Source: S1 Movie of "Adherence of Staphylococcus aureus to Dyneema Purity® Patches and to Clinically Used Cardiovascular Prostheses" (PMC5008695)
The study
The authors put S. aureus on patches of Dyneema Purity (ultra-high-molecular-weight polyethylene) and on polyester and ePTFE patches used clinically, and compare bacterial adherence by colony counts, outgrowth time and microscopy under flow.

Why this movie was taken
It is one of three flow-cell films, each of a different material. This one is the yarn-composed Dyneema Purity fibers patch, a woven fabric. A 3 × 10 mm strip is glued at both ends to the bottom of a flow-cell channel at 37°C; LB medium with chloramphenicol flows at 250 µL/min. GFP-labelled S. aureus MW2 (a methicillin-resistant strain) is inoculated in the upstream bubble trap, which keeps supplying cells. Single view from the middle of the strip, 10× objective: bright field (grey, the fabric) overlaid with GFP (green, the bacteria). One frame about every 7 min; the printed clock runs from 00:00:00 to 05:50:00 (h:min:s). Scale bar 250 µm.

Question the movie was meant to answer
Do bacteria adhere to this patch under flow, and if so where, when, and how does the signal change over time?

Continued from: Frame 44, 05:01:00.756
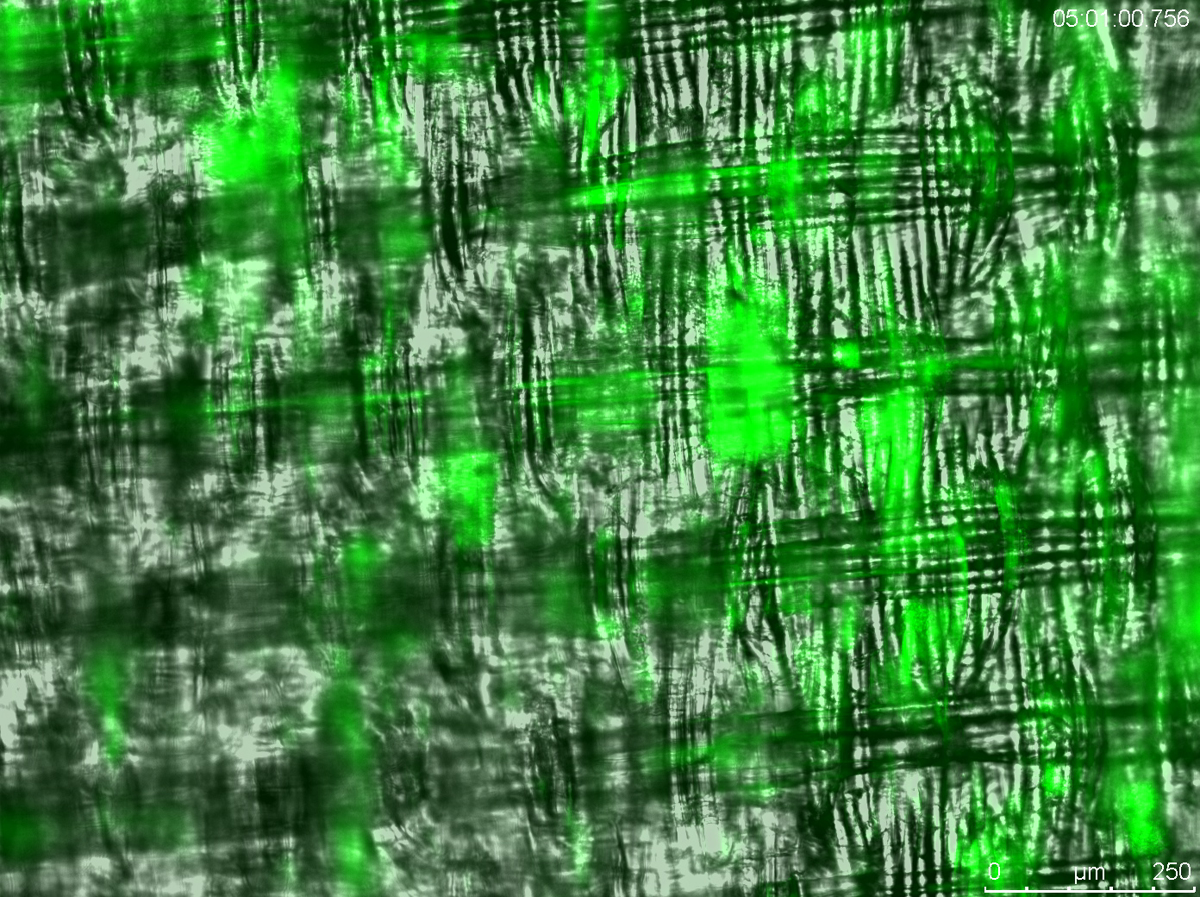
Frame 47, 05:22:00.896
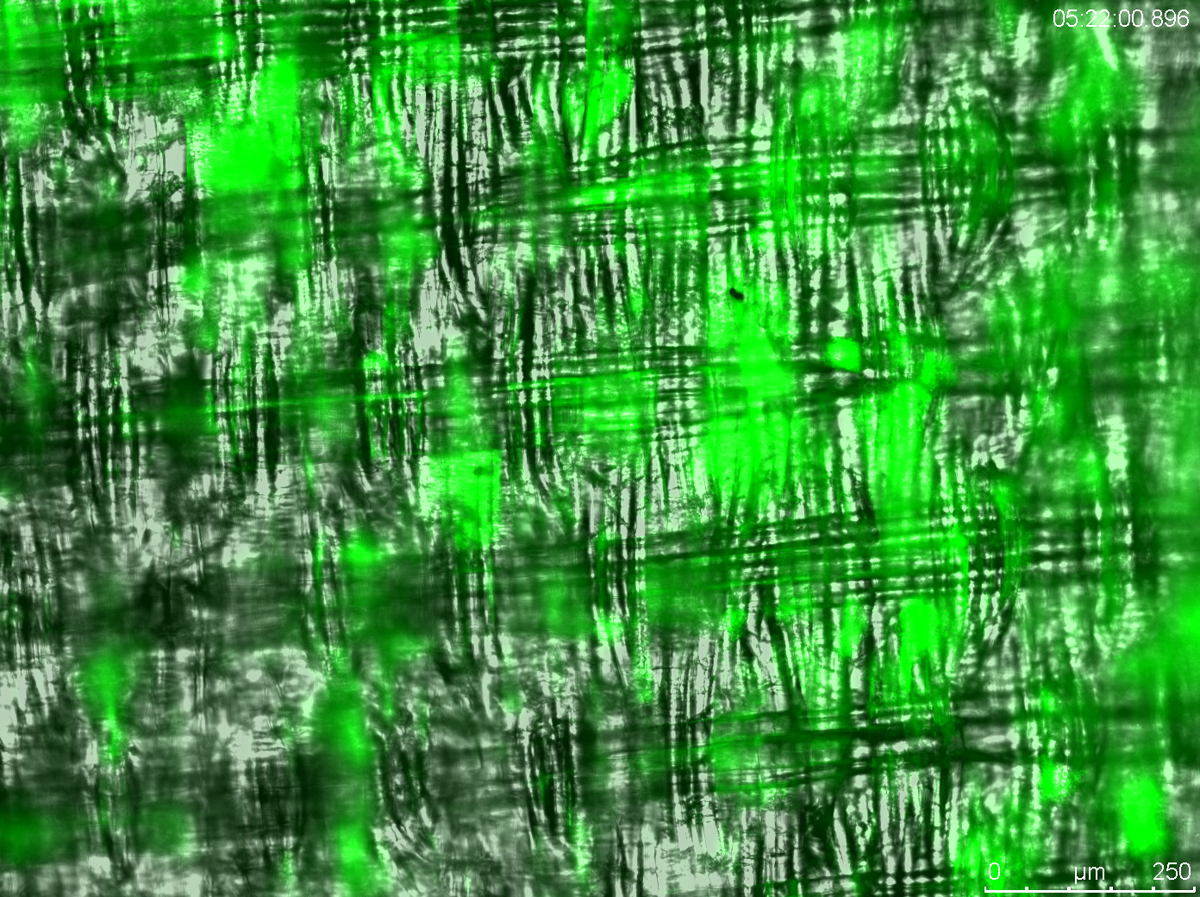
*S. aureus* is still gaining mass at about its earlier pace, while the sudden sharpening of the fabric by 5:15 is a shift of focal plane or fabric, not a burst of growth. By then blurred filaments are crisp across much of the weave, partly resembling the plane of the first two hours, and the central mass looks softer and larger. GFP rises only about a fifth across the shift, little more than in the intervals before it. The front of the mass, which had been creeping about 18 µm per 7 minutes, appears to advance by the same amount, so its steady spread may simply continue; the softer halo around it and the wider band in the adjoining grooves cannot be read as new spreading.

The new plane does show GFP continuing beneath or between filaments, supporting the earlier inference that bacteria occupy several depths of the fabric. Between 5:15 and 5:22, with the view steady again, GFP gains only about 10%, in the mass's fringe and the hazy populations beside the yarns. That fits continued division, less than one doubling being expected in that time, and is the smallest step of the past hour. One interval cannot show whether growth is slowing, since near-saturation also hides gain in the densest clusters. No large cluster is visibly lost, so retention still appears good.

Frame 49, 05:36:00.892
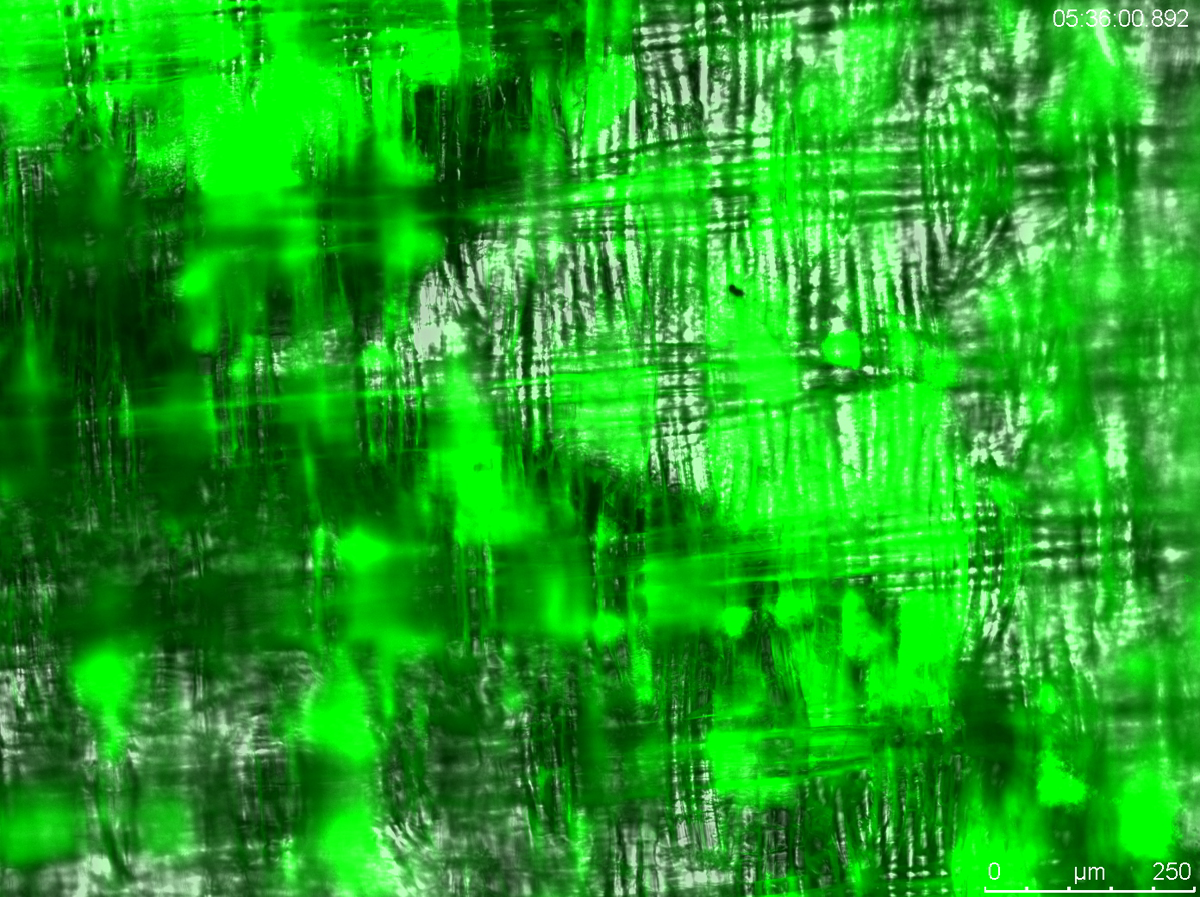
*S. aureus* keeps growing at its established sites until 5:29, but the abrupt change by 5:36 is mainly a physical disturbance of the flow cell. Transmitted light is almost lost over about half the weave behind smooth, sharp boundaries, while the fibers stay in place. An air bubble or air-liquid interface probably reached the patch; a dense bacterial veil is less likely, since much of the darkened area has only weak GFP. There GFP rises about 70% in 7 minutes, too much for division, against about 15% on the clear side. The gain is of similar size over weakly and strongly colonized fibers and fades gradually beyond the dark edge, so it looks more like an added diffuse glow than growth of each cluster. Fluorescence reflected at an interface or cells gathered there could both do this.

The dense central mass, outside the darkened zone, now transmits more light and has slightly less GFP, while the grooves between it and the neighbouring streak transmit less and fill with GFP. Farther away in the clear zone, transmitted light is unchanged. Cells have therefore probably been redistributed locally; in other work a passing bubble scrapes bacteria off and rearranges the rest (PMC5460265). Altered optics near the edge could still contribute. The compact neighbouring cluster and many other populations remain at their sites, so wholesale detachment is ruled out; local losses or transfers are not.

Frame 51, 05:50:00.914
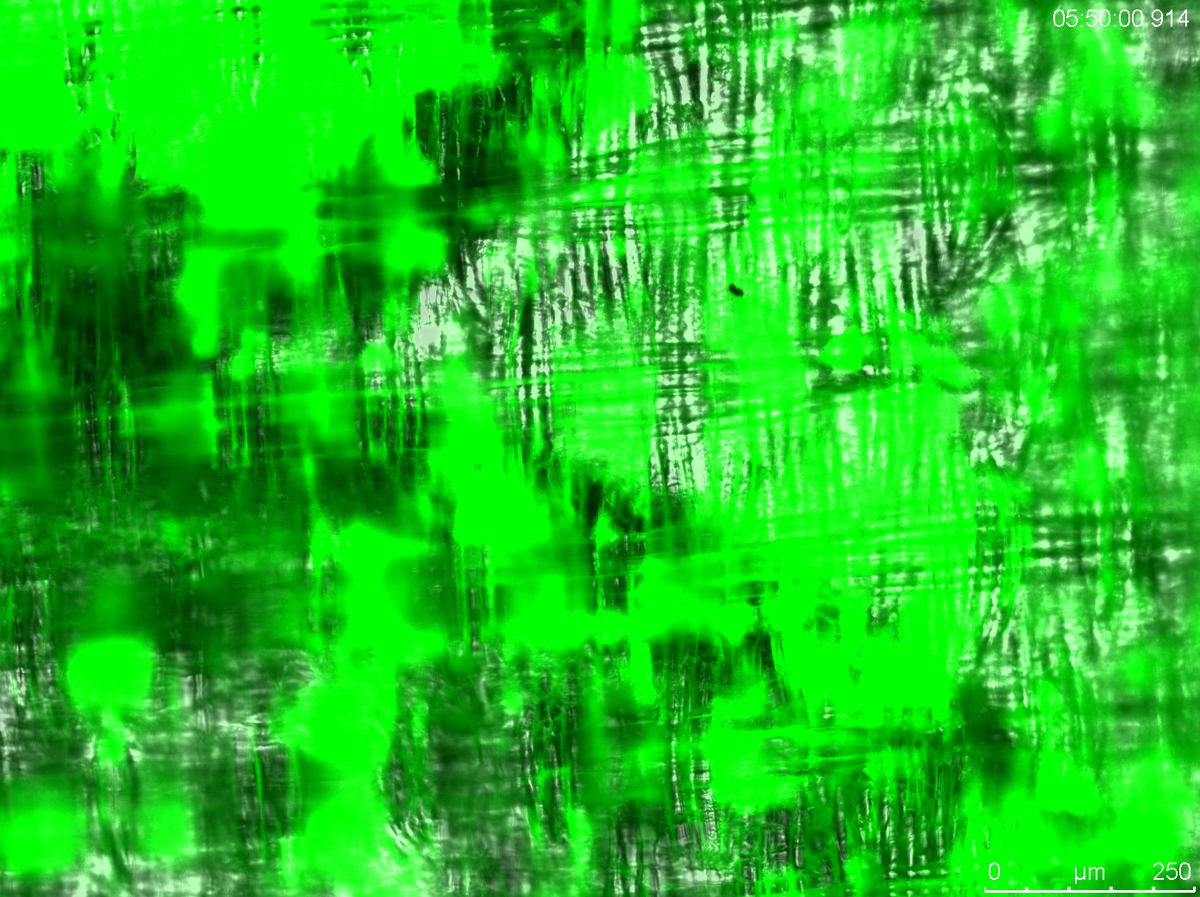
*S. aureus* populations keep gaining GFP at the end of the film, and after the one-step jump by 5:36 the rise is again slow enough for division. Where signal is not saturated it grows by roughly 30% to 50% in these 14 minutes, equivalent to a doubling every 25 to 40 minutes, close to the pace before the disturbance. By 5:43 the separate clusters below the central yarns appear joined into a broad mass, and by 5:50 the upper populations have also merged. Saturated signal has spread from about an eighth to more than a quarter of the field, which makes a steady rise look like sudden filling and hides the true gain in the densest areas. Cells may also still accumulate, perhaps settling in slowed or disturbed liquid; oxygen from trapped air aiding GFP maturation is only a guess.

The darkened zones keep much the same boundaries, which fits trapped air or a pinned interface. The compact cluster on the central yarn loses its crisp outline by 5:50 while its own signal keeps rising, so it is more likely spreading or being masked by its surroundings than dispersing.

Overall, bacteria do adhere under flow: persistent foci are detectable within the first hour, many early ones are lost, and the survivors expand along grooves and crossings and merge without a visible plateau. The last 15 to 20 minutes are unreliable for growth rate.

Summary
Flow carries non-motile *S. aureus* onto a woven polyethylene fabric, where cocci that hold on can divide among the filaments. Faint GFP foci appear from about 0:21; by 0:49 some twenty are present, about nine of them retained in place, and by 1:38 about sixty. This early stage has strong turnover: many specks last one frame, and three small clusters lose most of their signal between 1:10 and 1:31. By 2:27 bacteria plainly occupy a filament crossing and a groove on the central yarn. From then to 4:40 GFP across the weave doubles about every 25 minutes, slowing to about 30 by 5:08, as clusters enlarge in place and fainter ones emerge. Division is probably the main source, with continued capture adding cells. Fibers seem to steer the growing masses: streaks lengthen along grooves, and neighbouring foci merge by 4:40. No large cluster visibly detaches in this phase. A focal or fabric shift by 5:15 reveals bacteria at other depths. By 5:36 the flow cell is disturbed, probably by air or an air-liquid interface, and GFP jumps in the darkened half of the field faster than division allows; by 5:50 GFP covers much of the view, but the rise after the jump is again compatible with division. Redistribution, accumulation or changed optics probably explain the jump.

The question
Yes, *S. aureus* adheres to this patch under flow, but the movie answers the question only partly. The 0:00 frame shows no retained foci; those at 2:27 sit at crossings and grooves, and by 4:05 the same sites hold larger populations with many others. The 5:22 frame shows wide but uneven colonization, still without a plateau. "Where" is biased by focus, since blurred yarns hide small clusters. "When" means when foci became detectable: the first retained ones at 0:21 to 0:28, obvious to the eye only after about 1.5 hours. GFP cannot separate capture from division, and saturation hides late gains. The 5:50 frame cannot give a growth rate. Of the companion films, the polyester one also fills with GFP, while the ePTFE one shows no GFP gain at any time, so passage of inoculated medium alone need not raise the signal. Focus and display differ between films, so they cannot rank the patches here.

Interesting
1. Bacterial masses extend along grooves, and the dense central mass keeps one lateral margin within about 10 µm for an hour, although its front turned ragged by 5:01. Filaments may confine daughters and shelter them from shear. Moderately sure of the pattern, less of the cause. Test with confocal time-lapse at several flow rates, and on flat film of the same polymer.

2. The gap in the groove band on the yarn above the central one gained about fourfold from 4:05 to 4:40, faster than the weave as a whole. Faint signal was already there, so unseen founders are likely; short-range transfer by shear could add. Low confidence. Test by supplying two differently labelled strains, or by stopping the inoculum after one hour: clonal patches would indicate growth, mixed ones capture or transfer.

3. Early attachment is a filter: most first arrivals vanish, and even clusters that had grown for half an hour can lose three quarters of their signal within 14 minutes, whereas later large clusters hold. Maturing adhesion, matrix or simply size may explain the change. Moderately sure of the losses, not of the cause. Test with faster frames at higher magnification and a matrix stain.

4. At the apparent air-liquid disturbance GFP jumps in the darkened zone while the dense central mass thins and nearby grooves fill. A moving interface may redistribute cells without clearing the weave, or optics may brighten GFP. Low confidence. Test by injecting a bubble deliberately, imaging fluorescence alone with an oxygen-independent reporter, and counting colonies from patch and effluent before and after.

